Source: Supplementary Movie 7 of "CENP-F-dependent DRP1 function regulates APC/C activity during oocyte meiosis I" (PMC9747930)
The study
The authors deplete or overexpress DRP1, a protein known from mitochondrial fission, in mouse oocytes and test what it does in the first meiotic division, including how it affects the levels of cell cycle regulators such as cyclinB1 and securin.

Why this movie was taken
It is the control for an experiment in which other oocytes receive Drp1 mRNA to overexpress DRP1. This oocyte (from B6D2 F1 mice) was injected with control mRNA, whose identity is not stated, and with mRNA for mCherry-securin. Red is mCherry-securin; its brightness reports the amount of the tagged protein. There is a single panel with one colour, and no DNA, spindle or membrane marker is described. Live confocal imaging used a 40× objective. The printed clock gives hours:minutes after nuclear envelope breakdown, from 00:00 to 10:15, in 123 frames (about 5 min per frame on average; some frames repeat). No scale bar is visible in the first and last frames. Text labels present in the last frame are absent from the first.

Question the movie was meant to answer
How does the mCherry-securin signal in a control oocyte behave over time after nuclear envelope breakdown?

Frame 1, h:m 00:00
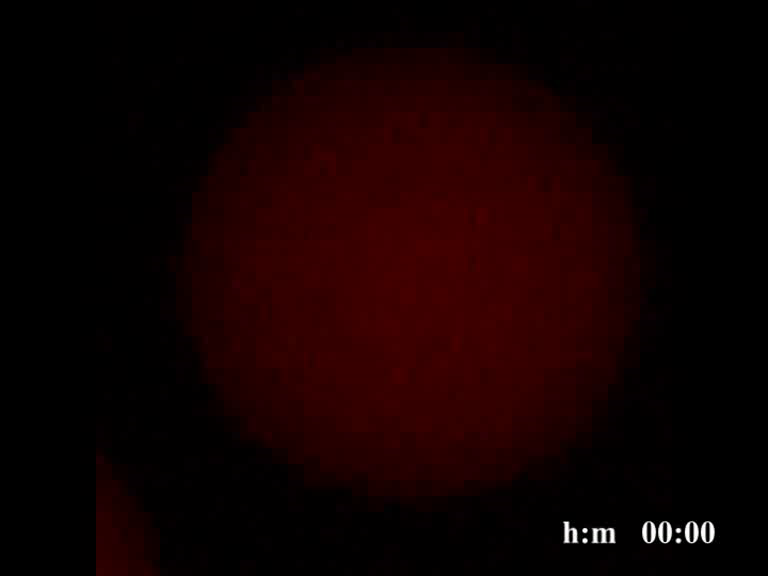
The mouse oocyte has just re-entered meiosis I after its long prophase arrest: its nuclear envelope has broken down, and its chromosomes must now be gathered onto a spindle before homologues can part. Securin is one of the brakes on that step. It binds and inhibits separase, the protease that cleaves cohesin along chromosome arms. In mouse oocytes generally, the spindle checkpoint restrains APC/C-Cdc20 for hours while kinetochores attach; once active, APC/C sends securin and cyclin B1 to the proteasome, freeing separase and lowering Cdk1 activity, so anaphase and polar body extrusion follow. The mCherry-securin signal therefore reports a balance between translation of the injected mRNA and destruction. This control oocyte supplies the baseline timing against which DRP1 overexpression will be judged.

At the zero time the oocyte holds only a modest pool of tagged securin, seen as dim fluorescence spread through the round cell. Translation has probably had limited time to build the pool, and APC/C-Cdh1, known to be active around prophase, may also be keeping it low. No nuclear compartment stands out, as expected after envelope breakdown, though without a DNA marker the chromosomes cannot be placed. The cell is undivided, with no polar body visible; part of a neighbouring fluorescent cell, probably another injected oocyte, enters at the edge.

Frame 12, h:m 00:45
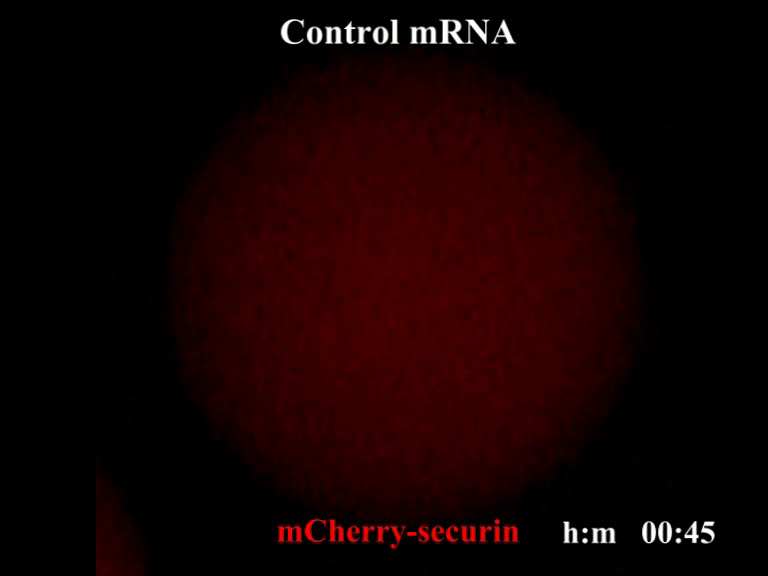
The oocyte is early in prometaphase I and its tagged securin pool is at most creeping upward: over 45 minutes the mCherry-securin signal gains about a tenth or less across the cell, and it never falls. So slow a gain means that translation of the injected mRNA is only slightly ahead of destruction, or that both are slow; brightness alone cannot tell them apart. Appreciable turnover is plausible, because in other mouse oocyte work APC/C-Cdh1 is the active form of the ligase through prophase and early prometaphase (PMC3659288).

The oocyte also shows no sign of anaphase, staying round and undivided. That fits an early stage when, in mouse oocytes generally, microtubules are still organising around the chromosomes and stable kinetochore attachments are hours away, though neither can be seen here. The finer mottling in the cytoplasm is probably compression rather than securin gathering on structures.

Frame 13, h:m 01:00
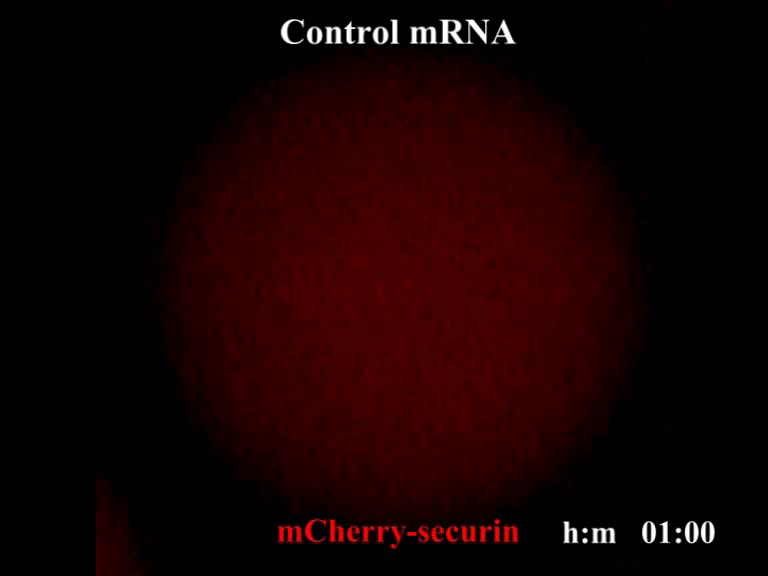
The oocyte is now visibly accumulating tagged securin: the mCherry-securin signal steps up by about a tenth between 00:45 and 01:00, in the outer cytoplasm as well as the centre, and stands roughly a fifth above its level at envelope breakdown at the cell centre. Translation of the injected mRNA is therefore probably outpacing destruction. The gain arrives as one abrupt step, and an oocyte in the companion DRP1 overexpression movie steps up by the same proportion at the same clock time, so an imaging change probably exaggerates this step; the direction is more secure than its size.

The lack of any fall argues against rapid, unopposed securin destruction at this point. That is what one expects an hour after envelope breakdown, when in mouse oocytes generally the spindle checkpoint is holding APC/C-Cdc20 back while kinetochores lack stable attachments. The oocyte is still round and undivided, so nothing suggests that separase has been released.

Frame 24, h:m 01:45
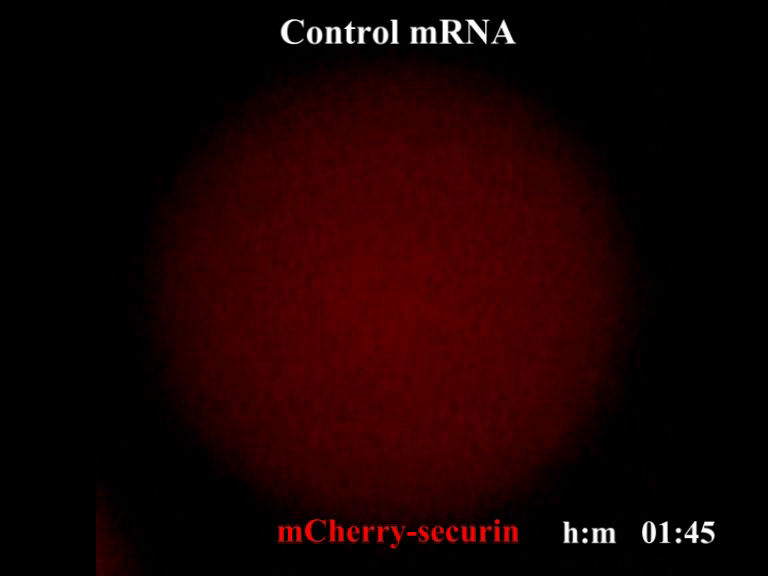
The oocyte keeps accumulating tagged securin, with synthesis outpacing destruction by a modest margin. The mCherry-securin signal climbs between 01:00 and 01:45 by about a sixth, in the outer as well as the central cytoplasm, so the gain at 01:00 was not a passing fluctuation.

The injected mRNA is probably still being translated while degradation weakens. In other mouse oocyte work, APC/C-Cdh1 gives way during prometaphase to APC/C-Cdc20 (PMC3659288), which the spindle checkpoint restrains, and that would let securin build up. Faster translation, or mCherry maturing in protein made earlier, could also contribute, and this signal cannot separate them.

The securin stays diffuse. In other mouse oocyte work, tagged securin is modestly enriched on the meiosis I spindle (PMC8358270), but the stronger central signal here is broad, probably reflects cell thickness and focus, and without a spindle marker cannot be read as that enrichment. The oocyte remains round and undivided, consistent with separase still being inhibited.

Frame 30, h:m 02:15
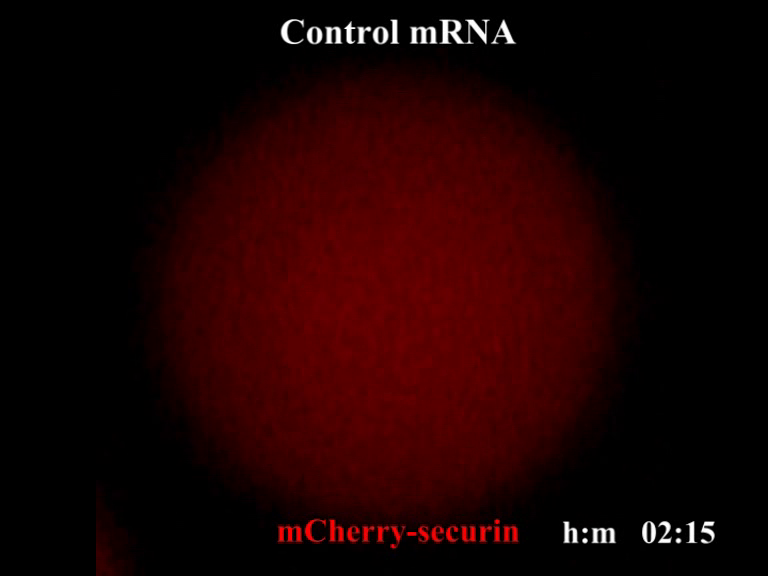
The oocyte keeps adding tagged securin faster than it destroys it, so the net accumulation noted at 01:45 is now a sustained trend. The mCherry-securin signal rises in small steps through 02:00 and 02:15, and the brighter region now takes in more of the cytoplasm around the cell centre. This gradual, diffuse gain fits continuing translation of the injected mRNA into a cell where securin destruction is weak, and makes a brief focus fluctuation less likely as the whole explanation.

The tagged protein's persistence suggests that APC/C-Cdc20 is still largely restrained. In mouse oocytes generally, the spindle is still being organised into a bipolar array around this time and many kinetochores lack stable attachments, so the checkpoint would be expected to remain on. Extra securin probably adds to the inhibition of separase, although neither endogenous securin nor separase is visible here. The oocyte remains round and undivided.

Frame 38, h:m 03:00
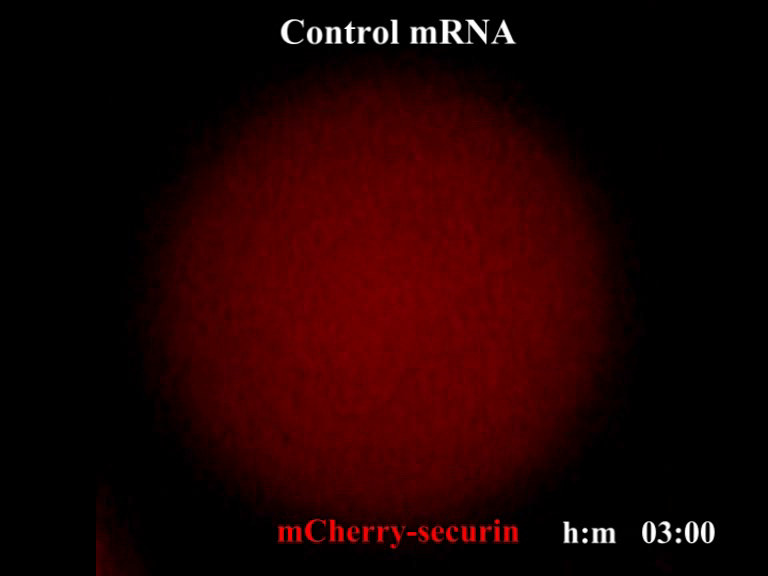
The oocyte is still in net securin accumulation at three hours, with translation of the tagged protein continuing to exceed its destruction. The mCherry-securin signal gains a further eighth or so between 02:15 and 03:00, across the outer cytoplasm as well as the centre. It looks flat up to 02:30 only because the movie repeats the same picture there, so that pause is not a pause in the oocyte. The pool is now nearly twice as bright as at envelope breakdown, and any photobleaching is not enough to reverse the trend.

No fall is visible, so APC/C has not yet become active enough to outrun synthesis, although some securin could be turning over unseen. That matters because in other mouse oocyte work, securin in excess of separase is destroyed in late prometaphase, ahead of the separase-bound pool (PMC8280194). If that holds here, the first decline would probably report loss of this free pool rather than immediate separase release. The oocyte remains round and undivided, with no sign of anaphase.

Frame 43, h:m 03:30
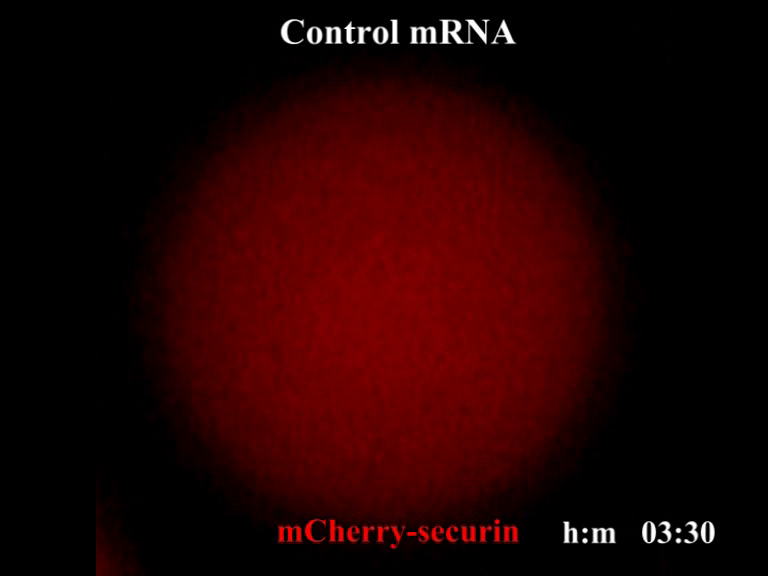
The oocyte goes on stockpiling tagged securin through mid-prometaphase I, with the mCherry-securin signal slightly stronger at 03:15 and again at 03:30 across the broad central cytoplasm. The gains are small, but they extend the earlier rise in the same direction with no sign of a plateau, so synthesis still exceeds destruction.

Around this time in mouse oocytes generally, a bipolar spindle is forming or has formed, but many kinetochores still lack stable end-on attachments. The checkpoint is therefore probably still limiting APC/C-Cdc20, and cyclin B1, which shares this destruction route, would be expected to build up too, keeping Cdk1 activity climbing. Neither can be seen here. The growing pool also means more securin must be cleared before anaphase, and the added tagged copies could themselves slow that slightly.

The oocyte remains round and undivided, with securin diffuse throughout the cytoplasm.

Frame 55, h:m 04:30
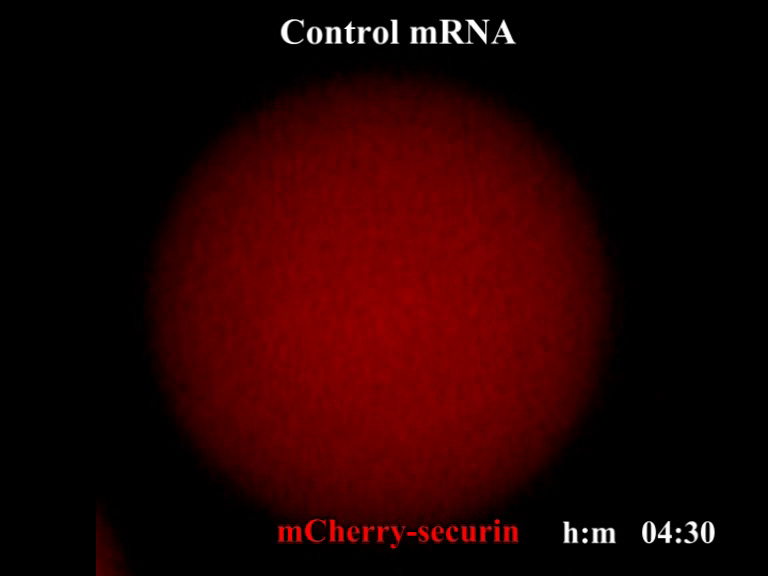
The oocyte is still adding tagged securin at four and a half hours, so destruction through APC/C has not yet overtaken synthesis. The mCherry-securin signal strengthens slightly through 04:00 and again by 04:30 across the broad central cytoplasm. The cell margin sharpens abruptly at about 04:00, and the neighbouring cell's edge does too. That points to a focal shift rather than a cortical change, and it may account for some of the gain. The rise from 04:00 to 04:30, after the shift, suggests that real accumulation continues.

In mouse oocytes generally, the spindle is bipolar by now and kinetochores are progressively gaining stable attachments. Checkpoint signalling would then be weakening, and securin destruction often begins within the next few hours, well before polar body extrusion. Nothing here shows that switch yet: securin stays diffuse, and the oocyte is round and undivided, consistent with separase still being inhibited.

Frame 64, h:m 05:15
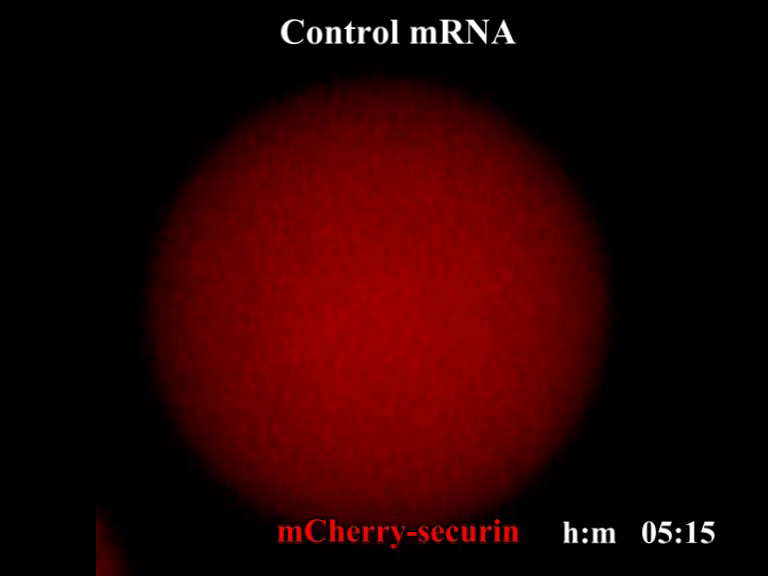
The oocyte is still building its tagged securin pool past five hours, so whatever APC/C activity exists remains too weak to outpace synthesis. The mCherry-securin signal gains about another tenth between 04:30 and 05:15, in steps at 04:45, 05:00 and 05:15 that lift the outer and central cytoplasm together; the apparent standstill before 04:45 is a repeated picture. The cell margin stays about as sharp as before, so this gain is harder to blame on focus than the one around 04:00. The brightest zone shifts slightly along with the whole cell, so securin is not relocating.

In other mouse oocyte work, rising Cdk1 activity helps stabilise kinetochore attachments during these hours, and checkpoint proteins leave kinetochores gradually. APC/C-Cdc20 may therefore be starting to escape inhibition here, hidden beneath continued translation; net accumulation cannot show that the checkpoint is fully on. The oocyte remains round and undivided, with no sign of anaphase.

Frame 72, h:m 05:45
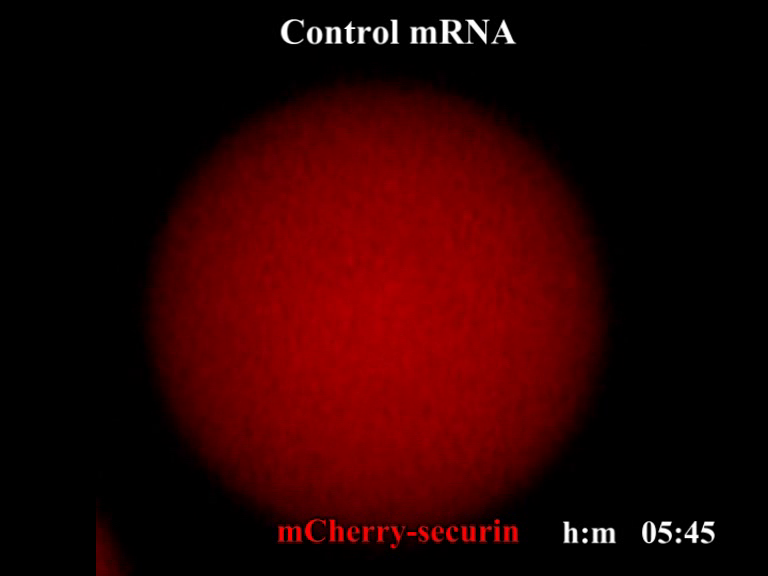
The oocyte is still gaining tagged securin at five and three-quarter hours, so synthesis keeps its lead over destruction. The mCherry-securin signal rises by about 7% between 05:15 and 05:45, in two clear steps that lift the central and outer cytoplasm together, and nothing suggests a fall.

If the injected mRNA is translated at a fairly steady rate, which is a guess, the first sign of APC/C-Cdc20 activation should be a slowing of this rise, then a plateau, before any loss. No slowing shows yet: the pool is growing about as fast as it did between 04:30 and 05:15. Mouse oocytes can enter anaphase with some bivalents still imperfectly aligned (reviewed in PMC6416240), so securin destruction could start without every chromosome settled, though none is visible here. The oocyte remains round and undivided, with securin diffuse, and shows no sign of division.

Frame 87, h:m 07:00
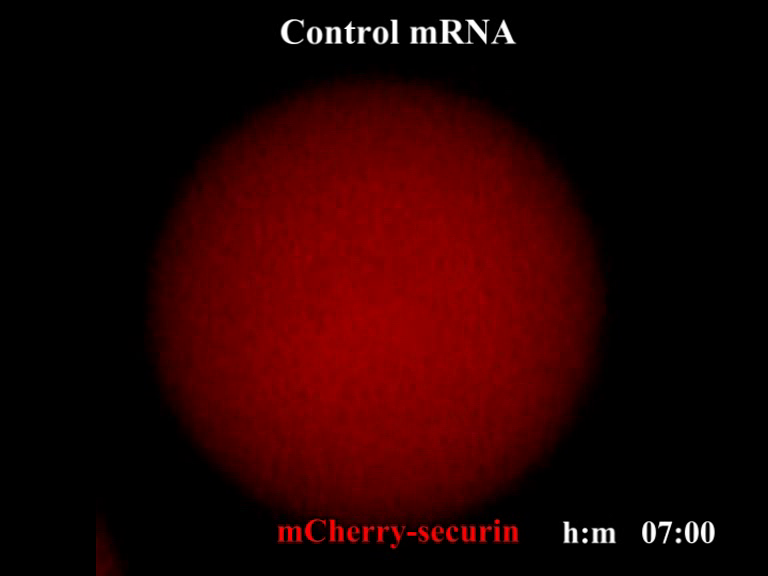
The oocyte has tipped from net securin accumulation to net loss. The mCherry-securin signal creeps up only a few per cent more from 06:00, reaches its maximum at about 06:30 to 06:45, then falls in steps that grow from about 2% to 6%, so that by 07:00 it is about an eighth below its peak and clearly dimmer than at 05:45. The order, a slowing rise and then an accelerating fall, is what APC/C-Cdc20 activation should produce if translation continues. The timing matches other mouse oocyte work, in which tagged and endogenous securin peak around 6 to 7 hours (PMC8358270).

The cell shifts slightly and the neighbour's visible edge dims as well, so focus or illumination could contribute, unless that oocyte is at a similar stage. The oocyte's margin stays sharp, which argues against focus as the main cause.

The loss is diffuse, with no local site of destruction apparent. If other mouse oocyte work applies, free securin goes first, beginning while checkpoint protein is still detectable on kinetochores and more than two hours before separase becomes active (PMC8280194), so this fall need not mean the checkpoint is satisfied. Cyclin B1 would probably begin falling too, though it is not visible. The oocyte remains round and undivided.

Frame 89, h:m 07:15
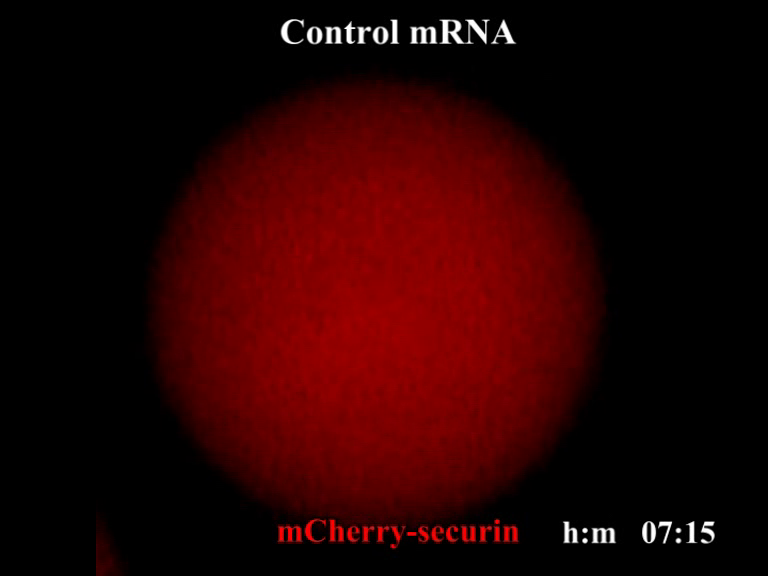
The movie gives no new view of the oocyte between 07:00 and 07:15: the picture is held while the clock advances, so the unchanged mCherry-securin signal says nothing about whether destruction has slowed. The turn to net loss at about 06:45 to 07:00 therefore stands as it was, neither confirmed nor weakened.

If APC/C-Cdc20 has begun to act, a loss spread over hours would fit mouse oocytes generally, where securin proteolysis in meiosis I takes about 2 to 3 hours (PMC8358270) rather than the minutes typical of mitotic cells. Most of the tagged pool remains in this view, and the oocyte is round and undivided, with no sign that separase has been released.

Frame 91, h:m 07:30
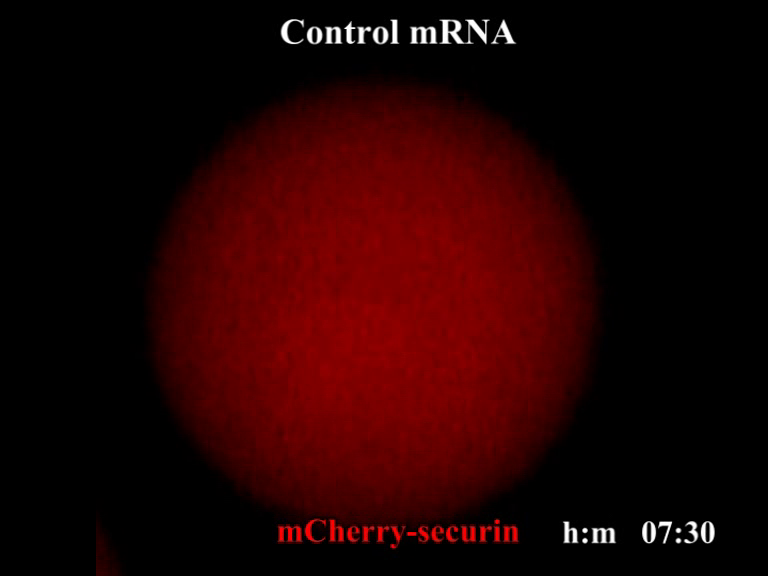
The oocyte goes on losing tagged securin: the mCherry-securin signal at 07:30 is about 9% lower than in the view held through 07:15, and about a fifth below its peak. This further drop supports the turn to net loss read at 07:00, so destruction has probably pulled ahead of translation as APC/C-Cdc20 becomes active.

The dimming is broad rather than local, with the central and outer cytoplasm losing nearly the same fraction, as expected if soluble securin mixes through the cytoplasm faster than it is destroyed. The neighbour's visible edge also shrinks and the oocyte's outline shifts slightly, so movement or focus could explain part of the drop.

Most of the tagged pool remains, and the oocyte is still round and undivided. Enough securin is probably left to keep separase largely inhibited, although the chromosomes cannot be seen to confirm that anaphase has not begun.

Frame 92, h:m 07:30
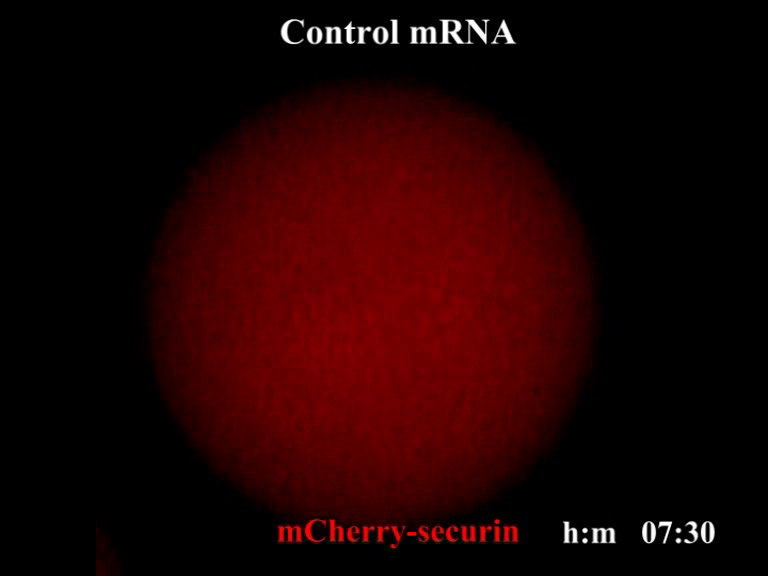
The oocyte continues to lose tagged securin, and the fall is now easier to see: the mCherry-securin signal drops again across the central and outer cytoplasm. The cell outline barely changes, which makes movement or focus a weaker explanation than it was for the previous drop. Photobleaching alone is also unlikely, since the signal rose for hours under the same imaging. The neighbour's visible edge dims too, so a shared illumination change remains possible unless that oocyte is also destroying securin.

The printed clock still reads 07:30, so the true interval is uncertain and I would not calculate a rate from this step. APC/C-Cdc20 is probably now clearing securin well ahead of new translation, and in mouse oocytes generally cyclin B1 falls alongside it, lowering Cdk1 activity. A substantial diffuse pool remains, and the oocyte is round and undivided, so securin loss still precedes any visible polar body extrusion.

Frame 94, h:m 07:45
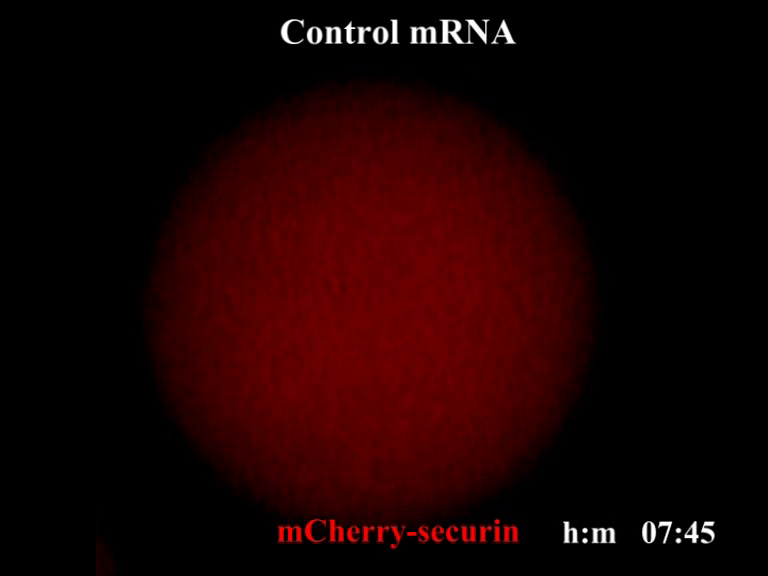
The oocyte keeps clearing tagged securin faster than it makes it: the mCherry-securin signal falls another visible step by 07:45, with the central and outer cytoplasm both dimmer. Successive losses since about 06:45, with no rebound, make sustained APC/C-Cdc20 activity the best explanation. The neighbour's edge is fainter again, so shared illumination or focus drift may add to the drop, unless that oocyte is degrading securin too.

The side that dims slightly more probably reflects a small shift of cell or focus, since soluble securin should mix through the cytoplasm.

In other work on mouse oocytes, cyclin B1 is falling by this stage and the spindle is moving toward the cortex, preparing an asymmetric division; neither is visible here. A clear pool of tagged securin persists and the oocyte stays round, without a polar body. Separase is probably still largely inhibited, but that inhibition should weaken if the decline continues.

